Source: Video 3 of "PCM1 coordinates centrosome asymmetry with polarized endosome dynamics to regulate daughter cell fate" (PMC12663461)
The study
The authors film radial glia progenitors (RGPs), the neural stem cells of the embryonic zebrafish forebrain, and ask what the centrosome-associated protein Pcm1 does when these cells divide and how it relates to endosomes carrying the Notch ligand Delta D (Dld).

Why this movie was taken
It is one of three example recordings of Pcm1 and Dld together in living embryos of about 24 hpf, with no pcm1 knockdown or knockout. Pcm1-GFP (green) comes from mRNA injected into one blastomere at the 16-cell stage, giving sparse labelling. Magenta is internalised Dld, labelled by antibody injected into the brain ventricle. Myr-TdTomato marks cell membranes; the text calls it red, but it appears blue in the frame seen. The movie opens with a text card, then shows a single panel with basal up and posterior to the right. Each frame is a projection of 8 planes 1 µm apart, every 30 s; the printed clock reads 18 min at the end. Scale bar 5 µm.

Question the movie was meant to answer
Where are Pcm1-GFP and the Dld signal as an RGP divides, and how is each shared between the two daughter cells?

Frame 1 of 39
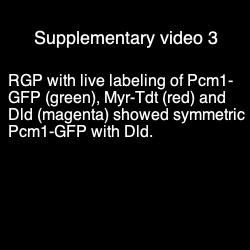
Radial glia progenitors are the stem cells of the embryonic zebrafish forebrain, elongated cells that span the neuroepithelium from the ventricle to the basal surface. They typically round up and divide near the ventricle, and at about 24 hpf many divisions yield one daughter that keeps self-renewing and one that differentiates. Notch signalling separates these fates: Delta D on one cell activates Notch on its neighbour, and earlier work found that endosomes carrying internalised Dld can move along the spindle, driven by dynein, into one daughter preferentially. Pcm1 scaffolds centriolar satellites, granules that dynein carries along microtubules toward centrosomes, so it could plausibly link the centrosome to these endosomes.

Here Pcm1-GFP reports the tagged protein in sparsely labelled cells, the antibody follows Dld taken up from the ventricular surface, and Myr-TdTomato outlines membranes, so each daughter's share can be judged once the cell divides. Pcm1 has not been depleted, although the tagged copy is added on top of the native protein.

No cell is visible yet, so its mitotic stage is unknown. The opening card gives the authors' reading, symmetric Pcm1-GFP with Dld, and does not say whether "symmetric" covers Dld too. The paper's file list instead calls Video 3 anterior-enriched and Video 2 symmetric; Video 2's own card and recording show the anterior case, so the list probably swaps the two. The coming frames must test this.

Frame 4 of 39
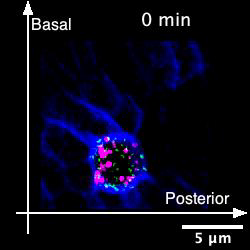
The progenitor has rounded up, as expected of an RGP entering or already in mitosis, but it is still one cell: Myr-TdTomato traces an unbroken outline with no furrow. Its chromosomes and spindle are unlabelled, so the exact stage is uncertain. By the printed bar it would be only about 4.5 µm across, against roughly 7 to 10 µm in the sister recordings, so the bar is probably wrong and absolute sizes are unsafe.

Pcm1-GFP sits in many small puncta around the periphery and through the cytoplasm, with a modest apical cluster but no two obvious pole-like foci. In other cells, satellites disassemble or disperse during mitosis (PMC8650133), which could explain this scatter. Yet in Videos 1 and 2 of this study mitotic RGPs keep a compact Pcm1-GFP cluster, so scatter is not the rule here. Internalised Dld occupies fewer, larger bodies, probably endosomes and their clusters, with about three quarters of the signal on the anterior side and a smaller apical-posterior group. That bias precedes division and does not yet predict inheritance.

Some Pcm1 puncta touch or overlap Dld, but many stand apart, and projection can superimpose separate depths. Neighbours show almost no Dld despite ventricular labelling, perhaps because signal outside this cell was masked.

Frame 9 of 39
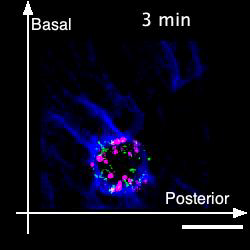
The progenitor is still rounded and undivided, with no furrow in the Myr-TdTomato outline, but its internalised Dld has been redistributed. The large anterior-basal Dld mass lasts through the first minute or so, then gives way to smaller bodies spread around the cell, and by 3 min groups lie near both the basal and apical sides. The anterior half's share of Dld falls from about three quarters to little more than half, so the opening bias has largely evened out for now and inheritance is still open. Endosomes probably reposition by motor-driven transport, with clusters coming apart, although 30 s sampling is too coarse to follow single bodies and cell rotation could contribute.

Dld stays sparse in the cell's middle, perhaps because chromosomes and spindle exclude endosomes there; neither is labelled, so this does not fix the stage.

Pcm1-GFP puncta also change places but remain dispersed, with brief patches and no lasting pair of pole-like foci. They are not quite evenly spread: about 60 to 70% of the signal lies in the anterior half, a modest lean. Contacts with Dld, such as the apical overlap now, come and go, so stable co-transport is not established.

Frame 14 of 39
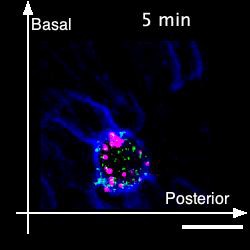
The progenitor is gathering part of its internalised Dld into a basal cluster while it remains one rounded cell. Small bodies near the basal membrane become a compact group by about 4 min, and the group persists to 5 min, so it is more stable than earlier contacts. Motors probably draw the endosomes together, but clustering cannot be told from fusion here. The basal site could be a cortical docking point. A spindle pole is less likely: in this study's control recording with labelled centrioles (Video 4), a mitotic RGP also holds Dld basally while its centrioles sit at the anterior and posterior sides. Other Dld bodies line the anterior side and the apical end, leaving less posteriorly, so the pool is not simply moving basally. A large apical-posterior Dld mass appears only briefly and may have come from another depth or cell.

Pcm1-GFP does not condense in step with Dld. Some puncta overlap or flank the basal cluster, yet others stay around the periphery, in an apical-anterior patch and across the middle. The cell is slightly longer apicobasally, but with no furrow this does not establish anaphase or the division axis.

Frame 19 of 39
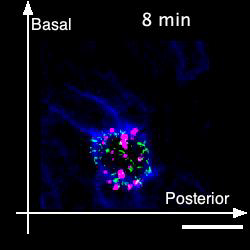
The progenitor keeps reshuffling its internalised Dld without dividing; the Myr-TdTomato outline is still one cell with no furrow. The basal cluster does not hold, so lasting docking there is not supported: by about 6 min most of the basal signal lies in a large basal-posterior mass beside smaller anterior bodies, and by 7 min smaller bodies dominate. Large apical and apical-posterior masses follow within one frame, and by 8 min Dld lies mostly in basal and apical groups, midway between the anterior and posterior sides.

Endosomes probably cluster and separate as motors move them, although bodies passing through the imaged depth could also produce such abrupt changes. The two midline groups could mark the poles of an apicobasal spindle, or lie to either side of a metaphase plate on an anteroposterior spindle. In this study's control recording with labelled centrioles (Video 4), Dld takes up such basal and apical midline positions while the centrioles sit anterior and posterior, which favours the second reading.

Pcm1-GFP stays dispersed around the periphery, with short interior streaks that might be satellites along microtubules or moving during acquisition. Its modest anterior lean lasts to about 7 min and is gone by 8 min. Its overlaps with Dld remain partial and brief, and no large Dld mass gathers a matching share of Pcm1.

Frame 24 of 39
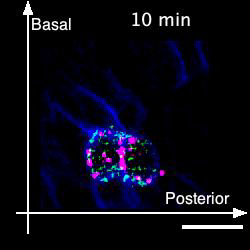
The progenitor has now begun to divide, along the anteroposterior axis. It starts to elongate along this axis at 8 to 9 min while shortening apicobasally, and by 10 min its outline forms two lobes with an apical indentation and a slighter basal one. This suggests anaphase and early furrowing, though Myr-TdTomato does not yet show a complete partition.

Internalised Dld gathers at the future boundary, and begins to do so before any furrow shows: in the second 8 min frame about four fifths of it lines up midway between the two sides. A large mass just posterior of the middle at 9 min gives way to basal and apical-central groups, then to a column along the division plane. In zebrafish spinal cord precursors, endosomes carrying Notch cargo collect on the central spindle before leaving (PMC11006876), which fits this column, although endosomes near the ingressing membrane could look similar. This study's control recording (Video 4) also shows Dld strung between the separating centrioles. Away from the boundary, the anterior half holds more Dld, but the equatorial pool is still unassigned. One posterior body lies outside the outline.

Pcm1-GFP remains scattered through both halves with no lasting bias. It borders the Dld column but does not concentrate there with it.

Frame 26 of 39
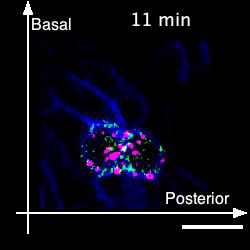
The progenitor is pushing on through cytokinesis while the Dld at its equator begins to split between the two sides. Its halves move further apart along the anteroposterior axis, and already in the first 11 min frame a deep basal notch faces the apical indentation, so the furrow is closing in from both sides and the open neck is under half the cell's height. By the second 11 min frame membrane signal nearly crosses it, but Myr-TdTomato still shows no clear, complete partition.

The Dld column lasts about a minute at most once formed: within 30 s of the last frame it becomes an irregular cluster leaning anteriorly, then separate bodies on both sides of the boundary, the largest just anterior. Endosomes leaving the central spindle on motors would fit, though the narrowing furrow could also displace them. The anterior lean is modest, and several bodies remain central or posterior, so inheritance is unsettled.

Pcm1-GFP stays in both halves, leaning slightly anterior, but is now denser near the boundary, particularly apically, with one strong central overlap with Dld. This may be brief association or crowding in the narrowing bridge, since the largest Dld mass carries little Pcm1.

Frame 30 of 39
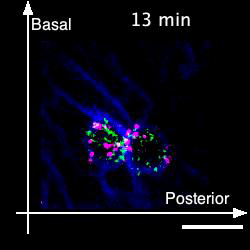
The progenitor is now separating into two daughters. The furrow draws the lobes apart to a narrow waist, and by the second 13 min frame Myr-TdTomato forms a nearly continuous partition between them. Abscission is usually later and cannot be judged here.

Internalised Dld stays at the boundary but increasingly extends into the anterior daughter: from 12 to 13 min a chain of bodies runs from the waist into that half, while the posterior daughter holds only a few scattered ones. Motor transport along central-spindle microtubules could produce this chain, as could crowding in the closing bridge. The anterior bias now persists across several frames, so I trust it more, although bodies on the partition remain unassigned.

Pcm1-GFP lines both daughters fairly evenly through 12 min and collects beside the partition, where some Dld overlaps it. In the last frame it looks denser anteriorly, but surrounding membranes shift too, so a depth change could explain this. Unequal Pcm1 inheritance is not yet established.

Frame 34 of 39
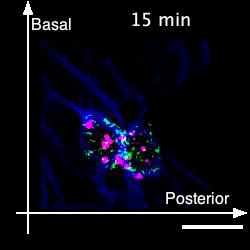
The two daughters are settling against each other after furrowing, and the anterior one now holds clearly more of the internalised Dld, roughly three quarters of the signal away from the boundary. Myr-TdTomato marks a persistent, broader boundary where the waist had been narrow, so the daughters probably re-adhere while still linked by a midbody, which is not visible here. From 14 min the anterior daughter keeps a large, elongated Dld mass near its centre, beside smaller bodies and a basal group; the posterior daughter has only small interior bodies. Endosomes have probably left the equator and clustered. A site around the anterior centrosome is not supported: in this study's control recording (Video 4), centrioles stay at the daughters' outer sides at this stage, away from the centre. Bodies on the partition and at the posterior daughter's edges remain unassigned.

Pcm1-GFP again occupies both daughters at similar density, so the anterior excess at 13 min was transient. It increasingly lines the shared boundary and the outer cortex, overlapping some Dld there, but the large anterior Dld mass carries little. So far Pcm1 inheritance looks roughly even while Dld does not, and the two are not partitioned as one unit.

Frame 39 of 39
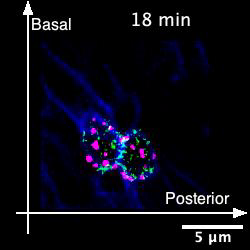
The two daughters now stay rounded and paired across a stable boundary, while the Dld inside them keeps redistributing. In the anterior daughter, the large central mass gives way to smaller bodies spread through the cell by 16 to 17 min, probably as clustered endosomes separate along interphase microtubules. The anterior share of Dld away from the boundary stays near three quarters until the first 17 min frame, then falls to a little over 60%. Meanwhile the posterior daughter gains an apical group by the second 17 min frame that is still there at 18 min, and its interior bodies enlarge. These could be endosomes from the boundary, fresh uptake or signal entering the imaged depth. The anterior bias ends modest, though two frames cannot show whether the change lasts.

Pcm1-GFP remains similar in both daughters, along the shared boundary and cortex, without a single dominant centrosome-like focus in either. It repeatedly overlaps Dld at the boundary's basal end, while many interior Dld bodies carry little. This supports roughly symmetric Pcm1 inheritance with only partial Dld association; Dld's final share and the daughters' fates remain unresolved.

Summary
Radial glia progenitors round up near the ventricle and divide. Notch signalling then helps set the daughters' fates, and earlier work found Dld endosomes can move along the spindle into one daughter. In this undepleted embryo, a rounded progenitor repeatedly regrouped its internalised Dld, while Pcm1-GFP stayed in scattered puncta with a modest anterior lean until about 7 min. At 8 min most Dld lined up along the future division plane, before any furrow. The cell elongated anteroposteriorly at 8 to 9 min and was furrowing by 10 min, when Dld formed a column at the division plane. The column broke up at about 11 min, probably through motor transport or displacement by the furrow. A chain of Dld bodies reached into the anterior half at 12 to 13 min, when a nearly continuous partition formed. From 14 min the anterior daughter held a large central Dld mass, which gave way to smaller bodies by 16 to 17 min; the posterior daughter's Dld signal rose in the last two frames. By 18 min two rounded daughters lay paired, with Pcm1-GFP in both and along their boundary. Abscission was not visible.

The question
The movie answers this partly. Pcm1-GFP is dispersed before division (frame 9), lies in both halves during furrowing (frame 24) and is similar in both daughters at the end (frame 39): from 14 min the anterior daughter holds on average about 56% of the signal outside the boundary. The anterior excess at 13 min, about 75%, was brief (frame 30), so roughly symmetric inheritance fits. This agrees with the opening card; the paper's file list calls this video anterior-enriched, but that label fits Video 2, where nearly all Pcm1-GFP enters the anterior daughter. This cell also differs from Videos 1 and 2 in lacking a compact Pcm1-GFP cluster. Dld gathers at the equator (frame 24), then favours the anterior daughter by about 65 to 80% of the non-boundary signal from 12 min, ending at about 60% (frame 39). Bodies on the boundary, late changes and imaging depth leave its share unsettled. Overlap is partial: Pcm1 covers roughly a sixth to a third of the Dld area, usually near or slightly above chance. One cell cannot show what is typical or whether Pcm1 moves Dld.

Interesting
1. Pcm1-GFP lines the daughters' shared boundary from about 14 min (frames 34 and 39). Satellites may gather on midbody-associated microtubules or at the new contact, but overlapping membranes could stack signal there. Moderate confidence in the pattern, low in the cause. Test with midbody and microtubule markers, endogenously tagged Pcm1 and thinner sections.

2. Dld lines up on the division plane from 8 min and forms its equatorial column without matching Pcm1 enrichment (frame 24), so this gathering may not need a local Pcm1 pool. Fairly sure of the mismatch, but some overlap rose briefly at about 9 min and native Pcm1 is unseen. Test by imaging a central-spindle marker with Dld, with and without Pcm1.

3. Membrane strands running basally and anteriorly meet the progenitor before division and later the anterior daughter (frames 9, 30 and 39). That daughter might inherit the basal process, a possible fate asymmetry alongside Dld. Low confidence, because the strands may belong to neighbours. Test with single-cell membrane labelling and lineage tracking with a Notch reporter.

